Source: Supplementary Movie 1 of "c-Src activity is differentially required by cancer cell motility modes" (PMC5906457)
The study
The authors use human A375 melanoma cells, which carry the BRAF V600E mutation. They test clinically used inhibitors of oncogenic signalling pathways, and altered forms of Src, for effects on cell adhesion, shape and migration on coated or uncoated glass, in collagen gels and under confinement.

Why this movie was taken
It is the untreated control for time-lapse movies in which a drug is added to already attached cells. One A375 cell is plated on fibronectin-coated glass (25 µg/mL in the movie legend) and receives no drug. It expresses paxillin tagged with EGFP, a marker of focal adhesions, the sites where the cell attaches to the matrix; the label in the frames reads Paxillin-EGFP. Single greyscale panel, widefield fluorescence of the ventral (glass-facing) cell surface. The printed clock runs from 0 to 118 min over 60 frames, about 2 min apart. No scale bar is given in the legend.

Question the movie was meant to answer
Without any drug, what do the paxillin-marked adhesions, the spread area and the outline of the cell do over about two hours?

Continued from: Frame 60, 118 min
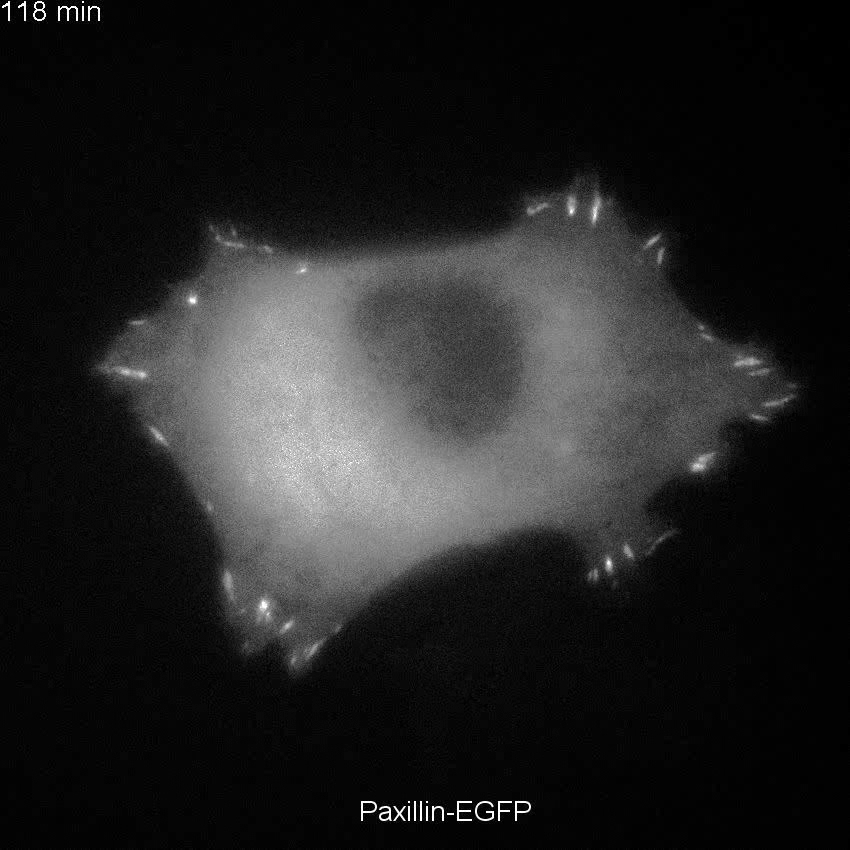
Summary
This A375 cell links fibronectin to actin through integrin adhesions marked by paxillin-EGFP; actomyosin probably pulls on them while actin drives protrusion at the edge. At 0 min it is multipolar, with fine paxillin puncta at its lobe tips. By 20 min many give way to fewer, longer streaks, consistent with maturation under load, and a thin process has grown and withdrawn. Between about 10 and 46 min the upper edge advances, most between 20 and 30 min, while the lower bay deepens and the central lower anchor dwindles. A ragged fan spreads from that site after 54 min and withdraws by 72 min, leaving a single long arc along the lower margin. Inner adhesions beneath the upper edge and in the right-hand lobe fade by about 72 min. The cell tightens slightly by 94 min, and protrusion partly resumes after about 104 min. At 118 min it is still spread and multipolar.

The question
Without drug, adhesions turn over individually but never disappear generally. Those large enough to count fall from nearly 50 to about 30 by 78 min and stay near that number, and they become more streak-like and more peripheral (compare 0, 20 and 78 min). Most that last also creep toward the cell centre, many by a fifth to a third of a nuclear diameter over the movie. Spread area stays similar, rising 1–2% by about 10 min and ending about 2–5% below its start. The outline keeps its main corners while the edges between them bow in or fill, and the cell does not migrate as a whole. The movie answers this clearly for this cell, but only partly as a baseline: it is one cell, and haze from the thick body could hide weak central adhesions. For scale, the cell in the companion dasatinib movie loses about half its area in the same time.

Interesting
First, adhesions on all sides slide inward at a fairly steady, slow pace while the lobe tips do not contract with them, so neither stage drift nor a change of scale explains it. In fibroblasts, weakening the integrin–paxillin link makes adhesions slide inward with actin retrograde flow (PMC8007706). Slipping and rebuilding at the inner end are both possible here. I am confident of the movement, not its cause; photobleaching marks on paxillin and integrin would separate the two.

Second, the nucleus travels about three-quarters of its diameter toward the upper edge by 94 min, with sideways reversals, while the anchors move far less. Unbalanced actomyosin or microtubule forces could move it. Labelling centrosome and actin, then disrupting nucleus–cytoskeleton linkers, would test this.

Third, several inner adhesions fade nearly in place, including the initially large one in the right-hand lobe, while peripheral streaks persist. This could reflect lower load or local Src/FAK-driven disassembly. Bleaching is an unlikely cause, because whole-cell signal drops only a few percent while another inner adhesion brightens. TIRF imaging with traction measurements would help separate the explanations.

Fourth, probes along the lower margin have different fates. Three withdraw (by 20, 46 and 72 min), but one at the lower right corner leaves small adhesions from about 26 min, and one at the lower left, from about 58 min, becomes a streak; both last to the end. The one at 118 min is unresolved. Success may depend on integrin engagement or actin support. Imaging talin and actin together across fibronectin densities would test it.

